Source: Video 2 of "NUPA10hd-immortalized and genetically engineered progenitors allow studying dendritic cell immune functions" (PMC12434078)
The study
The authors immortalise mouse bone marrow progenitors with either of two Hox-based genes (constitutive NUPA10hd or inducible Hoxb8), differentiate them into dendritic cells with GM-CSF, mature them with LPS, and test their functions against ordinary bone marrow-derived dendritic cells.

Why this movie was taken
It is one of three movies (Videos 1-3) of the chemokine migration assay. Mature dendritic cells are embedded in a 3D collagen I gel in a chamber with medium in one reservoir and 100 nM CCL19, a ligand of the receptor CCR7, in the other. No caption is available; from the order in the text this is probably the Hoxb8 cells, but that is unsure. Single bright-field panel, no fluorescent marker. The direction of the gradient is not marked in the frames. Images were recorded every 2 min for 8 h at 37°C; this file has 51 frames, with a clock from 00:00 to 200:00 (apparently min:s, so about 4 min per frame). Scale bar 100 µm.

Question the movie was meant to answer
How do these cells behave in the gel with CCL19 on one side: do they move, in what direction, and does their shape change?

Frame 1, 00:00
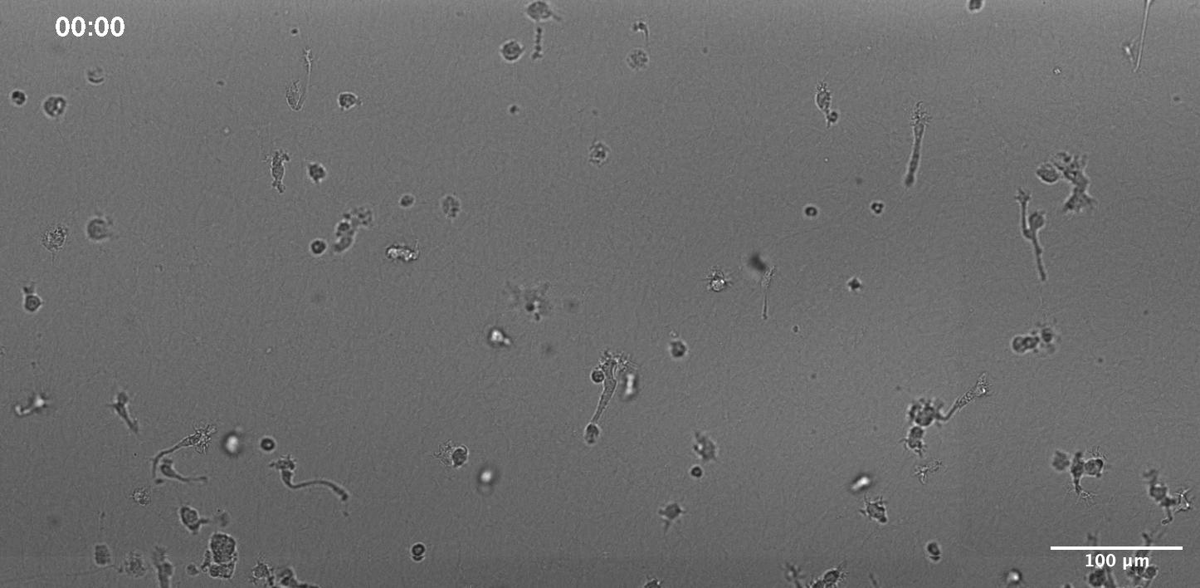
Mature dendritic cells carry antigen from tissue to lymph nodes, and here they sit in a collagen I mesh that stands in for the interstitium. In other work, LPS maturation raises CCR7, the receptor for CCL19. CCR7 signals through Gi, biasing actin polymerisation toward the side with more ligand, while myosin II contraction squeezes the nucleus and cell body through the pores and retracts the rear. This movement needs little integrin adhesion. The experiment asks whether Hox-immortalised progenitors yield cells that can read the gradient and move along it.

The population is already heterogeneous. Several cells are polarised, roughly 50-70 µm long, with a broad, spiky or ruffled end that is probably the leading edge and a thin tail that is probably the uropod. In several of them the broad end faces roughly the same long side of the field, opposite the scale bar, which hints at a shared cue, but one still frame cannot show movement. Other cells are stellate, with short dendrites on all sides, and have no clear front. Many are compact and round; these may be resting, less mature or dying. Some cells touch in clumps, as in the close-up, where an elongated cell extends away from two rounded neighbours, perhaps still tethered by its tail.

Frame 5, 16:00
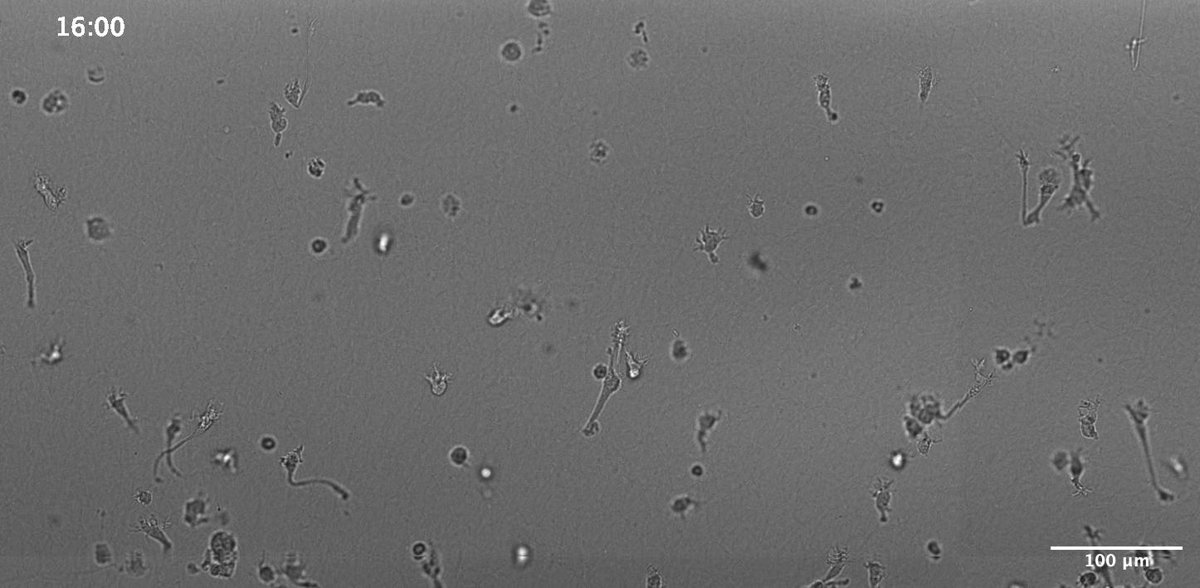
The polarised dendritic cells are crawling, mostly toward the long side of the field that their broad ends already faced, which supports reading those ends as leading edges. One spiky cell leaves its round neighbour and covers roughly 55 µm in 16 min (about 3.5 µm/min); another separates from a clump and travels about 35 µm the same way. Round cells beside them stay put, so gel drift is unlikely. CCR7 sensing of CCL19 from that side is the probable cue, though the gradient is unmarked.

Front and rear work unevenly. One long cell advances its front modestly while its rear retracts much further, leaving it short, probably through myosin II contraction. The cell extending from the clump keeps its tail there and barely advances, consistent with a tether. A V-shaped structure withdraws its tail while two arms point forward, perhaps one cell with competing fronts, or two cells. A few cells shift sideways, so not every cell follows the shared direction.

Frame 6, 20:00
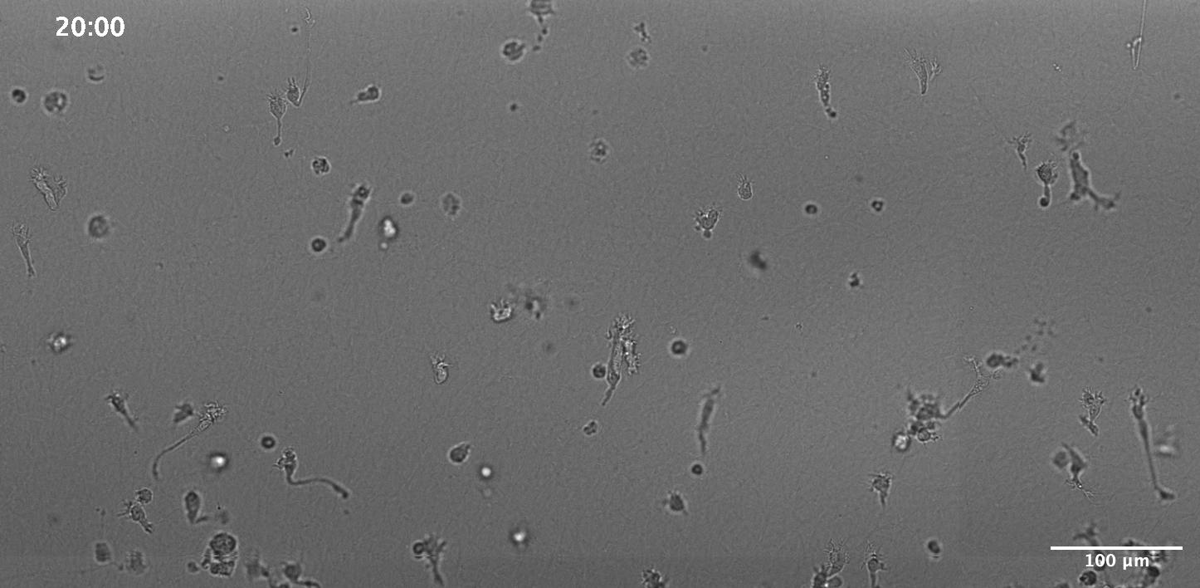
Rear retraction dominates this interval, and it frees several dendritic cells to keep crawling toward the same side. The V-shaped structure resolves into two cells that had met at their tails, so it was not one cell with competing fronts. The slimmer cell pulls in roughly 40 µm of tail (about 10 µm/min) while its front gains only about 10 µm; the other shortens onto a knob-like rear. Fast rear movement with a slower front fits stored tension released by detachment, probably driven by myosin II.

In the centre, an elongated cell's tail also shortens by about 20 µm, letting go of the small round body on which it had ended since the start. That body stays exactly where it was, so it is probably a separate rounded cell to which the tail had stuck, although a pinched-off uropod is possible.

Other cells are in the stretching phase: a long cell near the scale bar advances its front about 12 µm with its rear fixed. The clump-tethered cell stays anchored, reshaping its forked front without progress. The large branched cell extends sideways, while most isolated round cells remain still.

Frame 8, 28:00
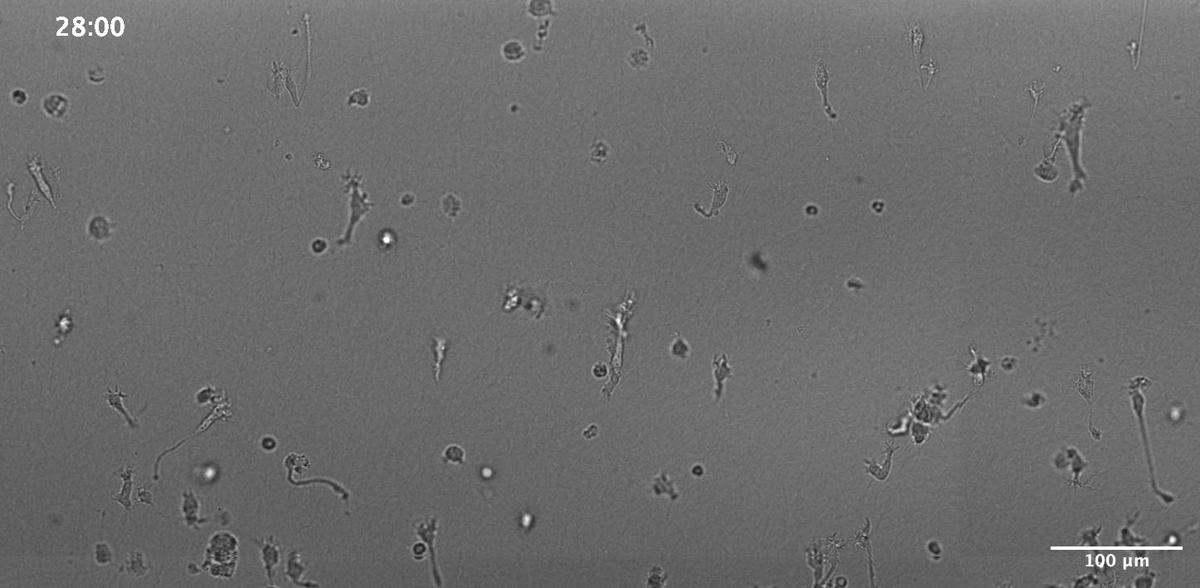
The large branched dendritic cell settles on one axis. Its sideways arm is gone within about 4 min, and the cell becomes long, with a broad front facing the shared direction and one knobbed rear. The earlier sideways extension was therefore a brief excursion, or a trailing arm. Fronts competing for actin, with CCR7 input biasing the winner, is a likely but unseen mechanism. Its neighbour pulls in its knobbed tail and reaches a thin process toward it, but the body barely moves.

Elsewhere the stretch-and-retract cycle continues. A small cell beside this pair crawls about 40 µm in 8 min (about 5 µm/min). The central elongated cell, now overlapped by a spiky neighbour, advances its front about 20 µm while its rear hardly moves, so it is stretching again after its earlier tail release; the round body stays behind. Near the scale bar, a cell stretches from a fixed rear and its longer neighbour remains anchored. The clump-tethered cell is still held; the dense body at its front may be an overlapping dark cell.

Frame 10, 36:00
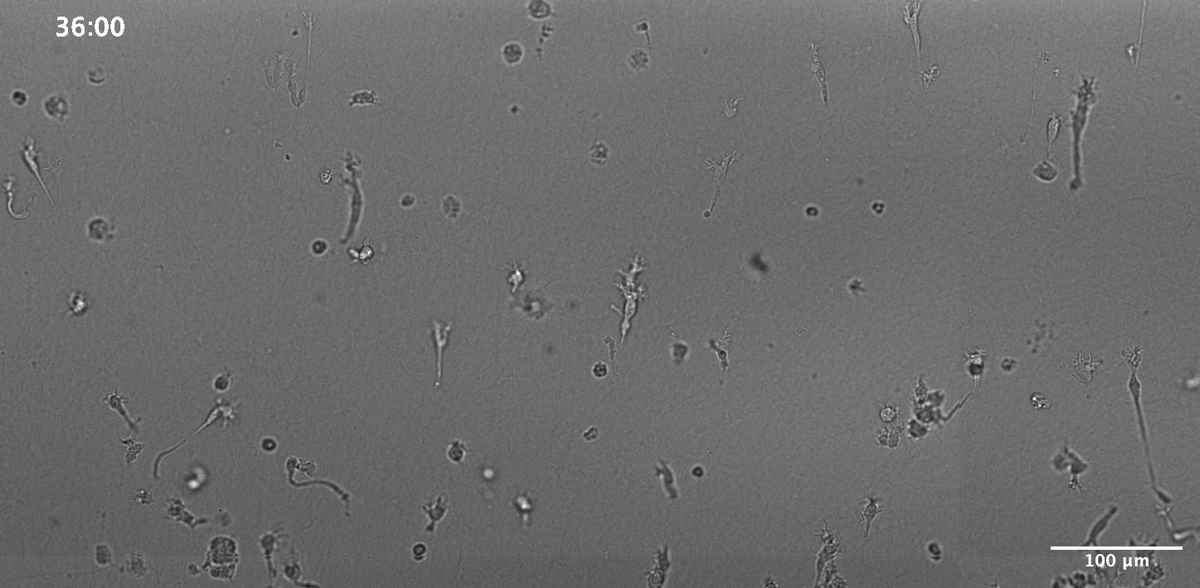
The dendritic cells keep advancing toward the shared side, but front and rear remain out of step. The large formerly branched cell and another thick cell each extend about 15-20 µm from fixed rears. The anchored cell near the scale bar pushes its head about 22 µm, thinning to nearly 120 µm long. Two others, near the opposite long edge, draw in about 35 µm of tail while their fronts gain about 18 µm. Local adhesion or entangled rears probably hold cells until contraction frees them. The central cell's front advances about 27 µm (3.4 µm/min), and its rear now comes forward by about 38 µm, leaving a small spiky body beside the round cell it had passed.

Shape also changes with polarity. A hooked cell straightens along the common axis, and a stellate cell becomes a spindle, as expected if one front wins.

A long-tailed cell stays anchored, while the dark body over its front moves clear, showing that two cells had overlapped. A bright round cell becomes spiky and shifts sideways, probably also entering focus; some round-looking cells are therefore active.

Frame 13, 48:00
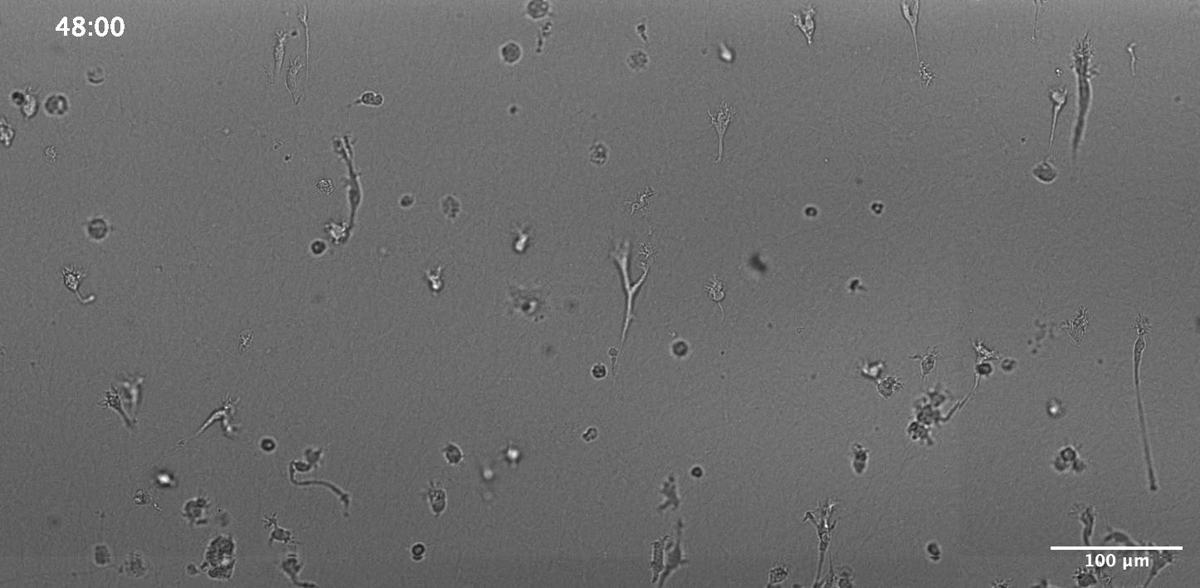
The dendritic cells continue their directed crawl, and more of them now break away from neighbours. Beside the clump, a spiky cell pulls free and moves about 15 µm in the last 4 min, while two adjacent cells cover roughly 40 µm in 12 min the same way. Protrusive force can therefore overcome some contacts, yet the clump-tethered cell only reshapes its front.

The spiky central structure comes apart: a small cell or fragment leaves ahead, and a Y-shaped body remains with its rear fixed. Two tail-joined cells or one cell with competing fronts could explain the Y.

Tail retraction and renewed stretching alternate within single cells. One spindle near midfield shortens within 4 min, then elongates again, its front advancing about 38 µm overall (3.2 µm/min). The thick cell gains a similar distance from a fixed rear whose knob disappears only at the end, consistent with delayed, probably myosin-driven release. Many isolated round cells remain still, again arguing against gel drift.

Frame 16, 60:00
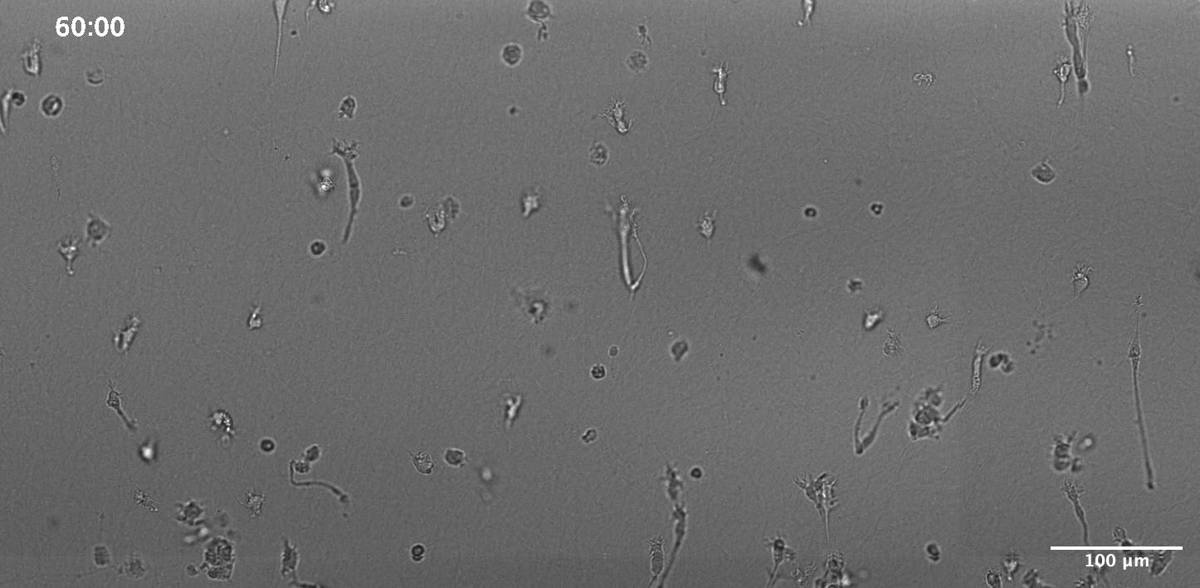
The dendritic cells keep crawling toward the shared side, at very different speeds. The small body that left the central Y-shaped structure covers about 60 µm in 12 min (roughly 5 µm/min) and spreads into a spiky cell, so it was a motile cell rather than a fragment. Behind it, the Y hauls in its tail mostly within the first 4 min, while its thick arm advances about 30 µm; a thinner arm stays joined at the rear, so one cell or two remains open.

Near the clump, a compact cell opens into a V within 8 min, both arms then lengthening the same way. It may be one cell steering two fronts around collagen, or two cells exposed as they separate.

Attachment still limits progress: the tethered cell narrows into a spindle without advancing. The long cell near the scale bar extends a thin front roughly 18 µm while its swollen body, probably containing the nucleus, and its rear lag. Protrusion alone therefore does not move a cell.

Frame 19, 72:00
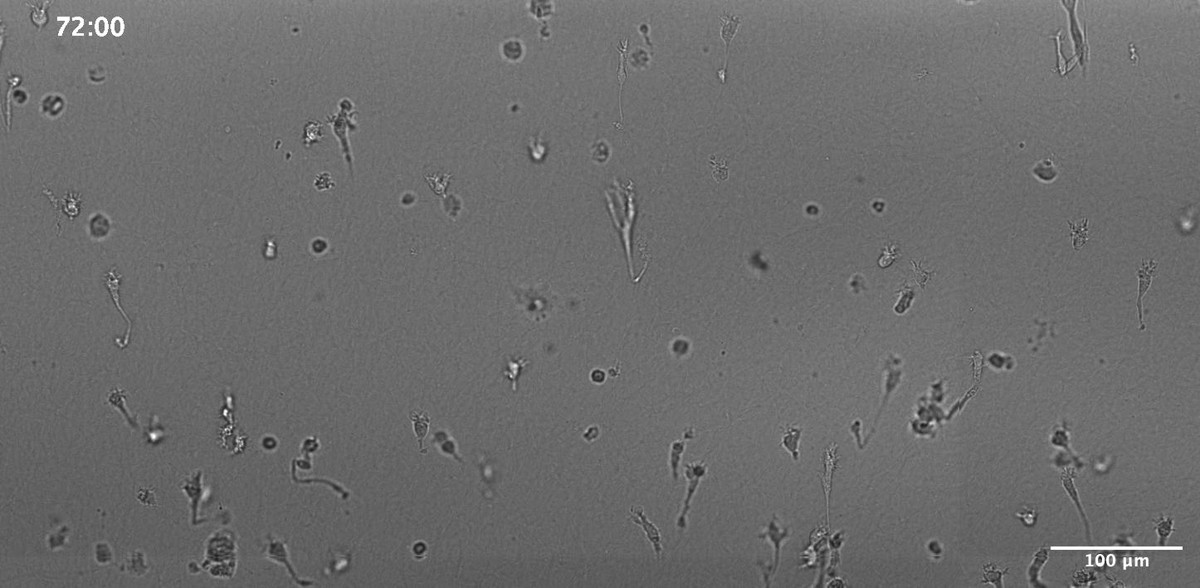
The dendritic cells' stored stretch is now being released. The long cell near the scale bar, anchored for over half an hour, pulls in its rear by about 115 µm in 12 min, mostly within 4 min (roughly 20 µm/min), while its front gains only about 25 µm. It ends about 55 µm long. This burst suggests sudden detachment under tension, with myosin II probably driving the shortening. A thick cell on the opposite side also drops from full stretch to a short tail in the last 4 min, its front now against a round cell.

The V beside the clump loses its symmetry. One arm advances about 35 µm, carrying a swollen body on a thin tail, while the other shrinks from about 40 to 20 µm. That favours one cell choosing between fronts, although two linked cells remain possible. The central Y splits its front again over a fixed rear.

Three short spiky cells crawl about 35-50 µm in the shared direction without stretching, so long-lasting elongation is not required for movement. The clump-tethered cell still makes no progress.

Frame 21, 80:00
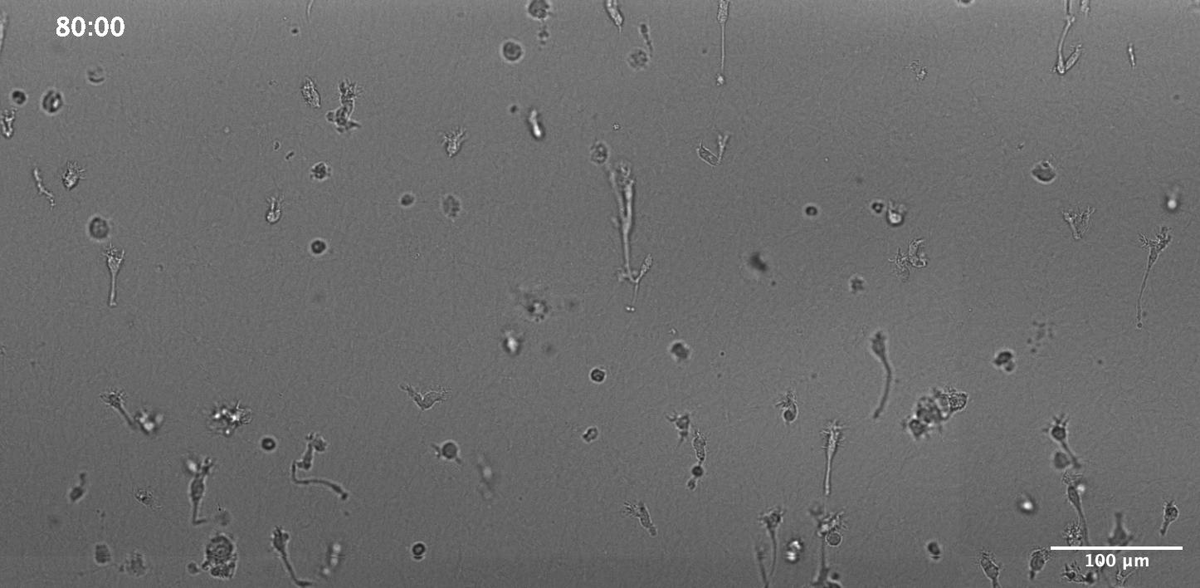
The dendritic cells continue toward the shared side, and this interval shows that contraction can end in either advance or recoil. The clump-tethered cell loses its extension: its front falls back about 25 µm in the first 4 min, and the cell then rounds up against the clump. Its rear attachment evidently outlasted its front's grip, so contraction, probably by myosin II, pulled the wrong end in.

The V beside the clump resolves into one long cell. Its shrinking arm vanishes into the tail, the former vertex moves forward about 25 µm and the winning front gains about 16 µm, strongly favouring one cell choosing between fronts. Three short cells elsewhere now show forked fronts, perhaps probing either side of collagen fibres.

A spindle frees its tail from a crowded group, and a thick cell draws in about 35 µm of tail. The central Y lengthens from a nearly fixed rear, where the small side process now looks more like a separate cell.

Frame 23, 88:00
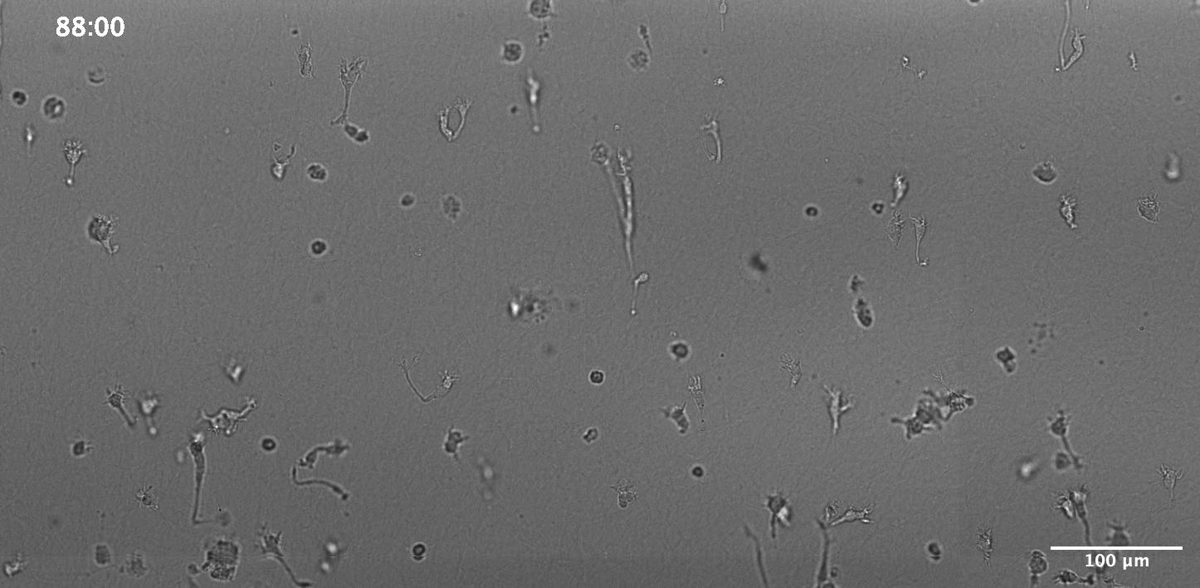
The dendritic cells keep crawling toward the shared side, and two long ones release their stretch almost at once. A spindle beside the right-hand clump and the forked, long-tailed cell near the right end each draw their rear forward about 55 µm in the first 4 min (roughly 14 µm/min), while their fronts gain only 10-15 µm. The spindle then slows just behind a small round cell. The right-end cell leaves the knob of its tail behind, and the knob stays put, possibly a pinched-off uropod tip left at the attachment. Such bursts again fit detachment under tension, probably powered by myosin II.

Front competition appears in several states. A small V collapses into one front with a hooked tail. Another, in the lower half, concentrates its body in one arm and leaves the other thin, while a third still extends both.

A spiky structure separates into two crawling cells, so it was never one branched cell. Elsewhere, a cell stretches away from round neighbours left behind. The clump's cells extend processes in several directions without dispersing, so they are active but probably held by contacts. The central Y barely advances.

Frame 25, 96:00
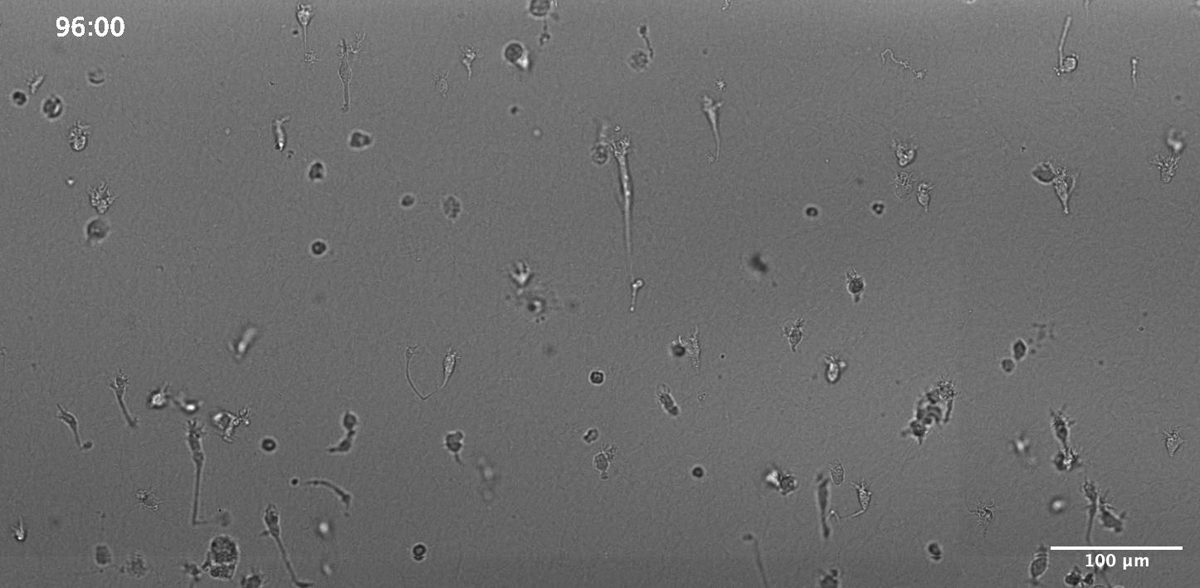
The dendritic cells keep advancing toward the shared side, and several branched shapes resolve as contacts break or a front wins. The C-shaped structure at lower left parts into a short cell heading the shared way and a curved one left behind, so it was probably two cells joined at their tails. The thick cell near the lower edge draws its rear into view and separates from a small cell and a hook-tailed one. The central Y's thinner arm, which had reached a stationary round cell, withdraws and leaves one main front beside that cell; a retracted front or a second thin cell would both explain this.

Near the right-hand clump, the shortened dark spindle crawls about 20 µm onto a small stationary cell ahead of it, so that the two overlap as one compact spiky shape. Contact slows it without visibly stopping it. Two short neighbours advance about 27 µm (3.4 µm/min). The clump itself contracts, then re-extends along another axis without dispersing, showing contractile activity but no net escape. Two anchored cells at lower left continue stretching from fixed rears.

